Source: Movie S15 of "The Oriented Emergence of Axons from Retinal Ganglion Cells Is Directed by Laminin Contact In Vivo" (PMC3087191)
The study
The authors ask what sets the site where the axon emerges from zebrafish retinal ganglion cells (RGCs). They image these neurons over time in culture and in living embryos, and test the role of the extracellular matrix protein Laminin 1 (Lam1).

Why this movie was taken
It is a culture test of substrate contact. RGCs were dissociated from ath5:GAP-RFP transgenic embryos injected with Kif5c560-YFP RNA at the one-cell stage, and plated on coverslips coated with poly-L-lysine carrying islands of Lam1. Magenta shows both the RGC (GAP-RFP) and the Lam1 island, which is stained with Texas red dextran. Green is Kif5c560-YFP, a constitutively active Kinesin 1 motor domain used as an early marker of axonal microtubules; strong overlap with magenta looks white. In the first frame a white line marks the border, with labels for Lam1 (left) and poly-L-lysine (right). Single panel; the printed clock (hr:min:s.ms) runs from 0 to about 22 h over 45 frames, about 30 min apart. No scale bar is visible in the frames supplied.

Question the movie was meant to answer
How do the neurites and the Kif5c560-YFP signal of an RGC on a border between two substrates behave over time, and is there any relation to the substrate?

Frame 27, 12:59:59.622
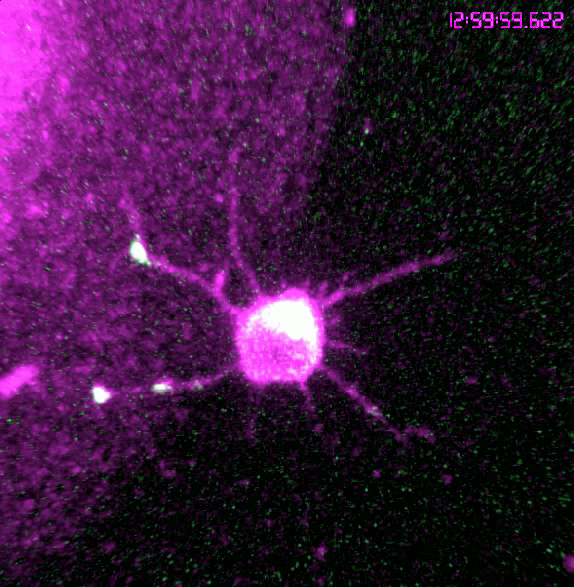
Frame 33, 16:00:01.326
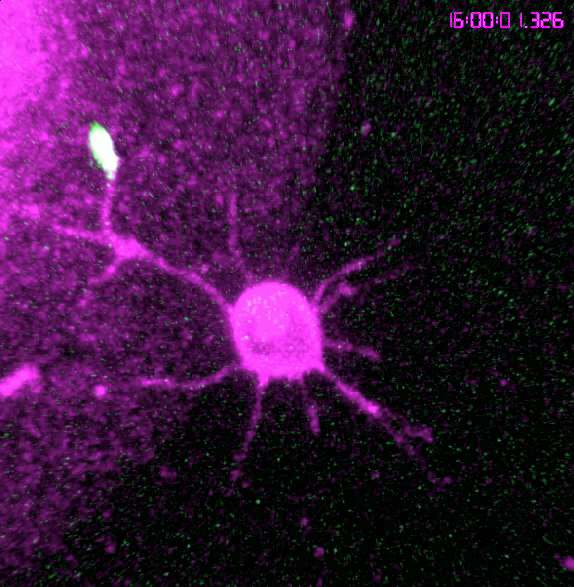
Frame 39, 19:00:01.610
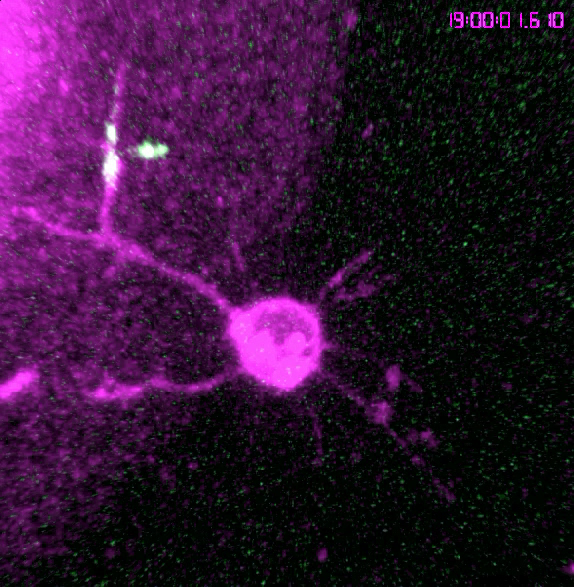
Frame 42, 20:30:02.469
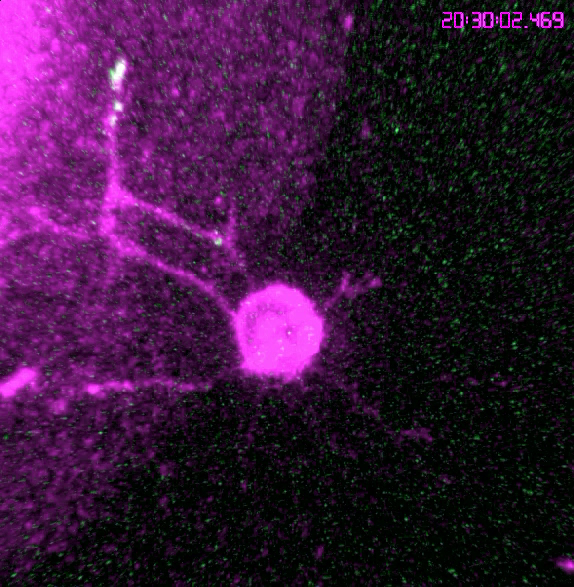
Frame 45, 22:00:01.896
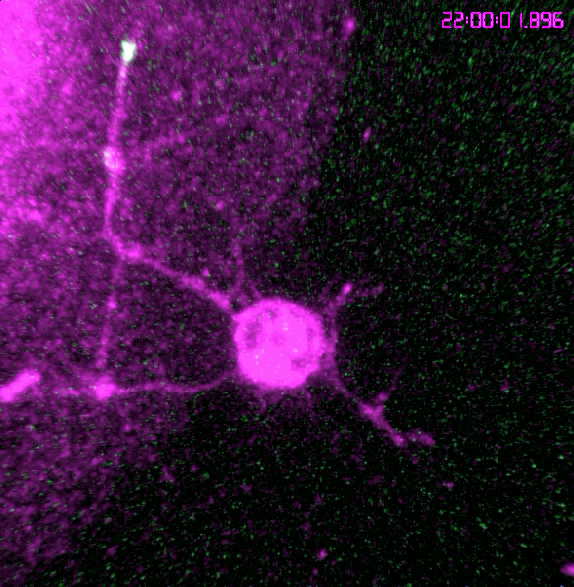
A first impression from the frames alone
The future branch point lies where motor first piled up and where the neurite tip kept stopping, hours before commitment. Seen: at 13 h this neurite carries a motor-filled swelling with a thin process turning off it. The motor then leaves, and at 13.5-14 h the empty tip ends near the same place. At 15 h motor returns to about that site, at 15.5 h it is a motor-filled branch point, and it remains the axon's bend until 22 h. The lasting axon was therefore a previously visited neurite. Inference: the first visit may have left a local memory (stable microtubules, adhesion or membrane) that biased the second capture and fixed the turn. A pre-existing adhesive spot on the Lam1 could also explain it.

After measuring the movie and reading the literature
Axon's first motor site marked beforehand, not its bend
In one cultured zebrafish retinal neuron, the place where the future axon first filled with motor protein was already the neurite tip's stopping place up to 1.5 hours earlier, and the axon later thickened just beyond it, but its lasting sharp bend lies elsewhere, so a memory left by the motor is not supported.

What cannot be tested comes first: this is one cell with one branch, sampled every 30 min, with membrane and laminin dye in the same red channel. No microtubule or adhesion label exists, so cause is untested.

The first reader thought the future branch point lay where motor first gathered and where the empty tip then stopped. Part holds. At 13:00 a motor blob sits at (139,252) with a process turning off it; motor then leaves, and the empty tip and brightest membrane stay close by until 14:30.

The rest weakens. At 15:00 motor lodges about 33 px further out. The lasting bend is there too, about half a soma diameter from the first site. Only the thickening from 15:30 lies near, 6-19 px away in 8 of 14 frames; over all frames the median offset is 18.5 px, which a random shaft site would match 24% of the time. The reader merged a proximal thickening with a distal bend.

The order of events also argues against a motor-made memory. A membrane spot is already at the site from 11:30 to 12:30, before motor. By eye it stands alone at 12:30, but shaft signal there is above neurite-free frames, so a thin shaft probably remained. A losing neurite offers a clearer parallel: a bead appears when its tip arrives at 3:00, remains distinct until about 18:00, outlasts one frame in which its shaft is undetectable, and fills with motor from 13:00. That neurite does not become the axon. Against any general rule, two bright pieces of an upper neurite vanished within one frame, so only 1 of 4 candidate spots is clear. Nor is the axon steadier at the site than elsewhere. The bead may even be a particle the tip met.

The best reading, held at about 55%, is an ordinary one: tips stick to laminin, later growth follows the same track, and motor collects at tips and nodes. Coincidence is the main rival.

Neither other movie opened repeats the branch claim. In S1 cell B the node moves and earlier pile-ups are scattered. In mmc14 motor returns to one bead after visiting another, with no branch.

The paper reports oscillation between Lam1 neurites before one wins and proposes capture and stabilisation by laminin. Fig 7C skips the 13:00 frame and marks no branch site. Published priming and wave studies concern which neurite grows or wins. Nothing here needs a new mechanism, so interest is low.

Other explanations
1. Motor-left memory (stable microtubules) fixes the branch.
For: thickening near the pile-up in 8 of 14 frames.
Against: the spot precedes motor; next motor 33 px off; bend 38 px off; the lower and upper Lam1 neurites were visited (lower at frames 27, 28, 31, 32; upper at 25-26) and lost. About 7%.

2. Coincidence on a short shaft, chosen after the fact.
For: 24% chance match; N = 1.
Against: red maxima at frames 24-30 agree within about 7 px, but were searched in a window. About 22%.

3. Pre-existing adhesive Lam1 irregularity.
For: on Lam1; unlabelled patches cannot be seen.
Against: nothing distinctive in the median of frames 5-23 (about 72nd percentile; spot response low); tips in frames 4-22 stopped elsewhere, by eye. About 13%.

4. Drift, duplicates or display: drift corrected, all frames differ; green saturates, which limits intensity but not position. Under 3%.

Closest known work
Nearest opened: PMC3087191, the source. Same cell, oscillation among Lam1 neurites, capture and stabilisation by Lam1. What is left: the measured offset between first pile-up, thickening and bend, and that the spot precedes motor.
PMC4805541 (opened, passages): actin waves drive transient kinesin transport and repeated neurite growth and retraction; no fixed substrate site in the passages read.
PMC13538037 (opened, passages): a soma-driven actin wave biases the receiving neurite towards axon fate; concerns neurite choice, not branch position.
PMC9635826 (opened, passages): microtubule network mobility controls Kinesin-1 entry; no site memory in the passages read.
PMC7815929 (abstract opening only): adhesion patches arrest retraction of cut axons.
PMC8440873 (abstract opening only): review of axon branch sites.
From memory, not tested here: paused growth cones mark later branch points, and retracting processes leave adherent membrane.

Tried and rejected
- Missing tests that cannot be run: many cells, microtubule or adhesion label, membrane separate from Lam1 dye, finer time sampling.
- Detached remnant at the winner site in frame 26: not supported by the shaft measurement.
- General rule that tips leave lasting spots: 1 of 4 clear. Most of the 25 strongest persistent spots in the field were there early and are substrate specks.
- Low lateral movement as a sign of an anchor: SD at the site (1.5-1.9 px) exceeds mid-shaft (0.7-1.1 px).
- 'Visited neurites win': visited losers exist in the main movie and S1, and mmc14 visits two bead contacts.
- Static Lam1 speck: none distinctive.
- Frame 43 bend trace discarded.

